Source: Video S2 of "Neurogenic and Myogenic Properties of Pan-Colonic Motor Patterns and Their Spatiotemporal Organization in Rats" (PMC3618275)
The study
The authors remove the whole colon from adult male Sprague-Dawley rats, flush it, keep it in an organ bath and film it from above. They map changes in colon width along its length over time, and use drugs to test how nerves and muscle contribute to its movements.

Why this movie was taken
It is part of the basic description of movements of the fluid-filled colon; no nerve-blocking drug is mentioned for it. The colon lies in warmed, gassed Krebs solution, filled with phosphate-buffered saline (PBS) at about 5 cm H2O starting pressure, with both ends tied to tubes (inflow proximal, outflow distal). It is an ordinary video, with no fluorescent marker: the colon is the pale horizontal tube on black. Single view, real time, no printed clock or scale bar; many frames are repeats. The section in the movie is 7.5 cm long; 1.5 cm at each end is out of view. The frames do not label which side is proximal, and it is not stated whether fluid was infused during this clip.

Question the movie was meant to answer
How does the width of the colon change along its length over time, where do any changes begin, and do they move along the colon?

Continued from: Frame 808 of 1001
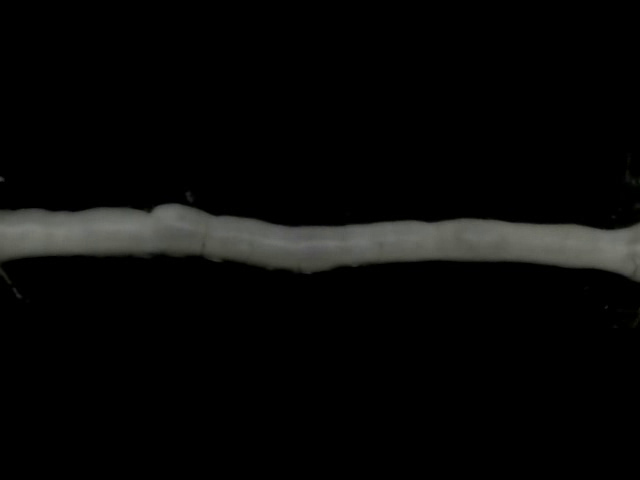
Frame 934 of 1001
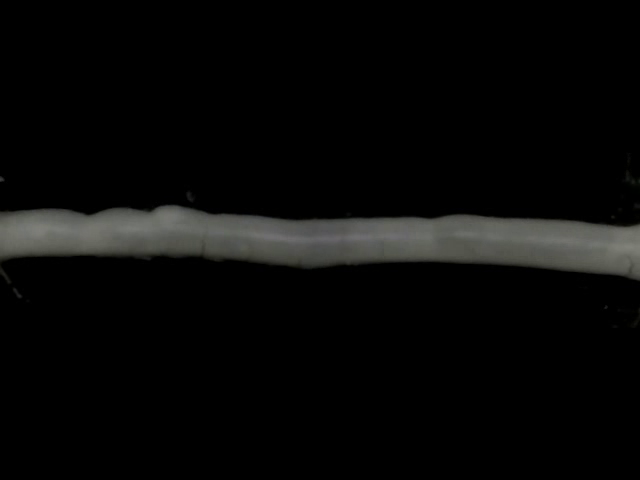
The first neck goes on generating ripples. The faint indentation from the last note proves real: it spreads in both directions, one part reaching the edge of view and the other the pocket's main bulge, where it fades while gut behind refills. Another then forms at the same starting place, sharpens and begins the same journey, about as long after its predecessor as that one followed the ripple before it. Regular recurrence from one site, with spread both ways, strengthens the case for pacemaker activity in interstitial cells coupled to circular muscle, although rhythmic enteric drive remains possible. The bulge again keeps its width, so these shallow waves neither pass it nor empty it.

Meanwhile the second neck's circular muscle keeps relaxing, widening by only about 5% at its rear but by roughly a fifth toward its front, mostly early. Its shoulder nearly disappears as it merges with the distended end, so the two segments probably share fluid freely again. The sag at its rear flattens early with only slight widening, fitting straightening under filling or longitudinal tone. Weak ripples therefore persist while the large propulsive contraction has ended, suggesting at least partly separate control.

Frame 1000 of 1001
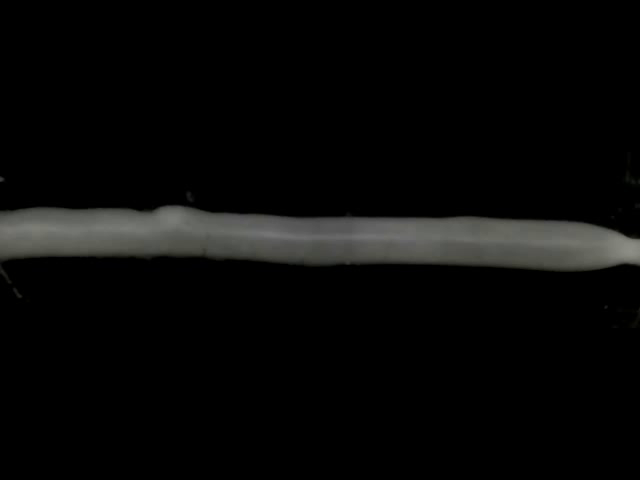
The circular muscle at the wide end has begun a new strong contraction, so the last note's picture of a colon left with only weak ripples was premature. A shallow waist beside the edge of view tightens from both sides, slowly at first and then more steadily, to about half its width. Gut on the hidden side narrows later, and gut just inside the waist also narrows late, so the constriction broadens both ways with no clear direction of travel. The narrowest point edges outward, but a dark mark on the wall slides outward by a similar distance, so that shift is mostly the gut moving, perhaps pulled by longitudinal muscle in the hidden segment. Prolonged distension there could have triggered enteric excitation, with pacemaker activity perhaps helping. In rat colon, separate retrograde contractions arise at the distal end between long-distance contractions (PMC11101669), and this could be the start of one.

Behind it, the refilled second neck tapers toward the constriction but otherwise keeps its width and straightens. The forming neck probably isolates it from fluid farther along, though flow is unseen.

Meanwhile the latest ripple finishes at both ends of its run: its inward part reaches the pocket's bulge and fades, with gut refilling behind it, and its outward part reaches the edge of view. That repeats the earlier path and supports regular pacemaker drive separate from the strong contractions.

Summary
The isolated colon combines circular muscle, which narrows the lumen, with longitudinal muscle, enteric neurons and pacemaker interstitial cells. Without a time scale, I give frame numbers. From frames 1 to 211 the fluid-filled gut showed only faint ripples sliding out toward the narrower edge. By frame 331 a strong contraction had entered from that end and advanced inward, stalling at a small hump by about frame 370. A second began in mid-gut by frame 361, enclosing a pocket that swelled slightly. Its front swept toward the wider end, leaving view by about frame 600, while muscle behind stayed contracted as a long neck. This probably drove fluid ahead, though flow was unseen and far-end gut distended again by frame 703. The first neck began relaxing from about frame 500; between frames 700 and 727 nearly the whole gut relaxed together and refilled. From about frame 500 ripples recurred in the first neck roughly every 100 frames. By frame 1000 a new strong contraction had formed at the wide end. In rat colon, tetrodotoxin abolishes long-distance contractions but spares ripples (PMC11101669), which fits nerves driving the strong contractions and pacemaker cells the ripples; no blocker tests this here.

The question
The movie answers this partly. Width starts about a third greater at the wide end than in the narrowest part (frame 1), falls to about half in the necks, then largely recovers (frame 1000). Strong contractions begin at several sites: at or beyond the narrower edge (frame 331), in mid-gut (frame 361) and near the wide edge (frame 1000). The mid-gut contraction clearly moves: frames 373 to 587 show its front travelling over 3 cm toward the wider end while its rear stays nearly fixed. The wide-edge contraction shows no clear direction. Ripples start 6 to 7 mm inside the narrower edge and spread both ways, outward to the edge and inward to the pocket, where they fade (frames 508 to 1000). The hidden ends obscure some origins and endpoints, speed per second cannot be given, and unmarked ends leave anal propagation likely but unproven.

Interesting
First, the first neck stalls, the pocket stays open and ripples fade at one site, where a small hump is present in frames 1 and 1000. Another recording of what appears to be the same colon (Video S1) shows strong contractions crossing this hump while ripples still end near it. It is therefore probably no fixed barrier to strong contractions, but may be a pacemaker or coupling boundary. Calcium imaging and histology across it would test this.

Second, the strong contractions build by a moving front but end almost at once along the gut. The long neck may prevent backflow until then. I am confident of the timing, less of the function. Sudden withdrawal of excitatory drive is one explanation, a burst of inhibition another. Pressure and dye would track flow; blocking nitric oxide, and tetrodotoxin, would test the nerves.

Third, ripples spread both ways from one site in the first neck, at a near-constant interval, while the second neck shows only faint, ambiguous ones. This looks like a local pacemaker, and the early faint ripples fit it too. Pacemaker strength may differ by region, or ripples may show only at intermediate tone. Electrical recording from both regions at controlled pressures, with nerve block and ANO1 inhibition, would help separate these.

